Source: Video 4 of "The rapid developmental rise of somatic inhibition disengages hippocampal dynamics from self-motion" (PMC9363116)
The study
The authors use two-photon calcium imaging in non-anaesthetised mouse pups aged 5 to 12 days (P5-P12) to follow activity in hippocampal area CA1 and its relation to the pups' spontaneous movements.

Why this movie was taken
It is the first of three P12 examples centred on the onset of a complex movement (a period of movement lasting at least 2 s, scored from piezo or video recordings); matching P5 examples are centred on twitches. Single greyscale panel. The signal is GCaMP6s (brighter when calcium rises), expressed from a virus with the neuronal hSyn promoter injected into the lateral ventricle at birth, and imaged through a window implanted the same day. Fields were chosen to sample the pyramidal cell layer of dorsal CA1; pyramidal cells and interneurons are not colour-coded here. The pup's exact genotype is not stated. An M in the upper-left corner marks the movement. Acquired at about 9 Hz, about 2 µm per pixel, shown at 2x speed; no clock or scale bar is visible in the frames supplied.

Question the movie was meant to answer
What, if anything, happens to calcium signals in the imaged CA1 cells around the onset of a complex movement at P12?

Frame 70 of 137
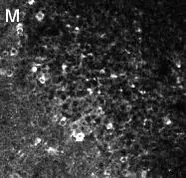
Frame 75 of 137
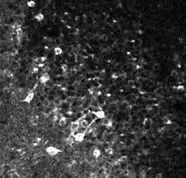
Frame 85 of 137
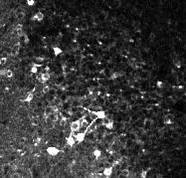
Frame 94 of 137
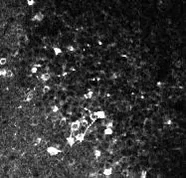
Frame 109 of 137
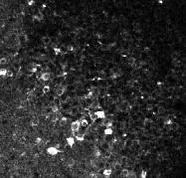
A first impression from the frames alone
A compact group of filled, process-bearing neurons switches on just before the surrounding layer dims. Frames: between about frames 72 and 89, several close neurons brighten strongly and stay bright while most ring cells do not join. Many have filled somata or visible processes, unlike the thin rings that dominated baseline, and layer-wide dimming follows. Knowledge: many hippocampal interneurons increase firing around movement in older animals, and locally projecting ones could quiet pyramidal cells. Inference: this may be a movement-recruited inhibitory group or a small excitatory assembly that recruits inhibition. Neighbouring cells also light up, so any inhibition is not uniform, and strong expression could account for filled somata.

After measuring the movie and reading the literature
Some probable inhibitory cells brighten around movement
When a 12-day-old mouse pup moves, a scattered minority of hippocampal cells, including a few solid-looking, branched ones that are probably inhibitory, light up while more cells fade, as the source paper already reports for whole populations; neither a special compact group nor a local quieting effect of these cells could be shown.

At P12 movement splits CA1 cells into risers and a larger number of fallers, and this movie shows one trial of that. The tests that the stronger claims need cannot be run, or came out against them. No marker shows cell type, nothing was silenced, and the one available proxy for local inhibition failed: cells near risers do not dim more. Here they dim less (rho 0.24, p=0.002), and videos 5 and 6 show no relation.

What is seen is solid. The named cells rise about two- to threefold between frames 66 and 87 and stay bright for tens of frames. Drift is at most 0.2 px throughout. Saturation makes the sizes lower bounds.

The first reader's picture needs narrowing. Filled cells are enriched among risers, 10 of 43 against 9 of 200, but most risers are not solid, and in videos 5 and 6 slightly more solid cells dim than rise (7 vs 5, 8 vs 7). The group is not clearly compact: similar cells switch on across the field, and picking cells without reference to response, 50 of 269 rise with chance-level clustering (p=0.28), despite 30% against 16% in the named box. Response-selected peaks did give excess pairs. The order is unresolved: risers lead in three of six analysis settings, tie in three and never lag, yet the right of the field dims from frame 64, before any named cell reaches half-rise.

The split repeats in both other P12 movies, with 14 of 320 and 30 of 328 cells rising and 226 and 231 falling. These appear to be one field, where 13 of 30 risers recur against one by chance, so they are not independent. In three P5 movies 207 of 244, 201 of 358 and 189 of 384 cells rise and at most three fall.

The best explanation is the paper's own population result. I infer that most of the 10 solid risers here are interneurons (about 70%) and make no claim for the other 33. Withdrawal of drive or a state change could produce the dip equally well.

The source paper already reports that at P10-12 interneurons go from 3.9% to 10% active after movement while pyramidal cells go from 1.3% to 0.4%, and proposes local inhibition with input changes as the alternative. CA1 GABA cells recruited by locomotion are known at later ages. What remains new is a weak, non-significant regional excess.

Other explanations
1. Mixed risers, a pyramidal assembly plus interneurons, possibly recruiting inhibition (about 40% that pyramidal cells are half or more of all risers; about 20% that they are most of the solid ones). For: 33 of 43 risers lack a solid core; ring cells such as (75,126) rise. Against: named cells with processes, solid cores enriched among risers.

2. A compact inhibitory group quieting its neighbours (about 3%). For: 30% vs 16% regional rate, excess pairs with selected peaks, rise leading in three of six settings. Against: blind clustering p=0.28, neighbours do not dim more in any of three movies.

3. Motion, focus or display artefact for the brightening (below 5%). For: noisier frames at movement, saturation. Against: shift at most 0.2 px throughout, 0.4 px in video 6, long persistence. z-motion untested. For the dimming, bleaching or a global drop may contribute in this movie (dark corner -17%); in video 5 the median cell recovers from 0.67 to 0.78.

4. Shared input or state change driving interneurons and separately withdrawing drive from pyramidal cells (about 40% as a contributor to the dip). Near-simultaneous onsets and absence of a local relation fit it; the paper leaves differential inputs open.

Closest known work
Nearest, opened: PMC9363116, the source paper. Same preparation, age and split, with labelled or inferred interneurons; it does not describe this trial cell by cell. What is left as new is a weak, non-significant regional excess of risers and nothing about cause.

PMC7486410 (opened in passages): early-born CA1 GABA neurons, 9 of 9 recruited during locomotion at later ages and correlated with assemblies. Same: movement-recruited CA1 GABA cells. Differs: age, subtype; no pyramidal dip in the passages read.

Abstracts only: PMC10808551 (adult parvalbumin and somatostatin cells rise with running), PMC12411278 (adult CA1 voltage imaging at odour onset), PMC11501041 (adult CA1 interneuron networks). They differ in age and stimulus.

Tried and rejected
Drift: rejected for all unique frames. Compactness: excess pairs with response-selected peaks did not survive outcome-blind picking. Local dip near risers: absent, opposite in this movie. Filled soma as the mark of a riser: holds as enrichment only; my earlier bright-area index was confounded by brightness, and the solid-core test replaced it. The solid-core test was not checked against known interneurons, and may miss small or saturated cells; its edge margin leaves 243 cells here, not 269. Order: three leads, three ties, no lag for risers; depends on baseline. Frames 60 and 62 may be blended by video compression, so onsets within a few frames are not separable. Time in seconds not attempted (duplicated frames). Video 2's automatic marker end failed, so a fixed window was used.

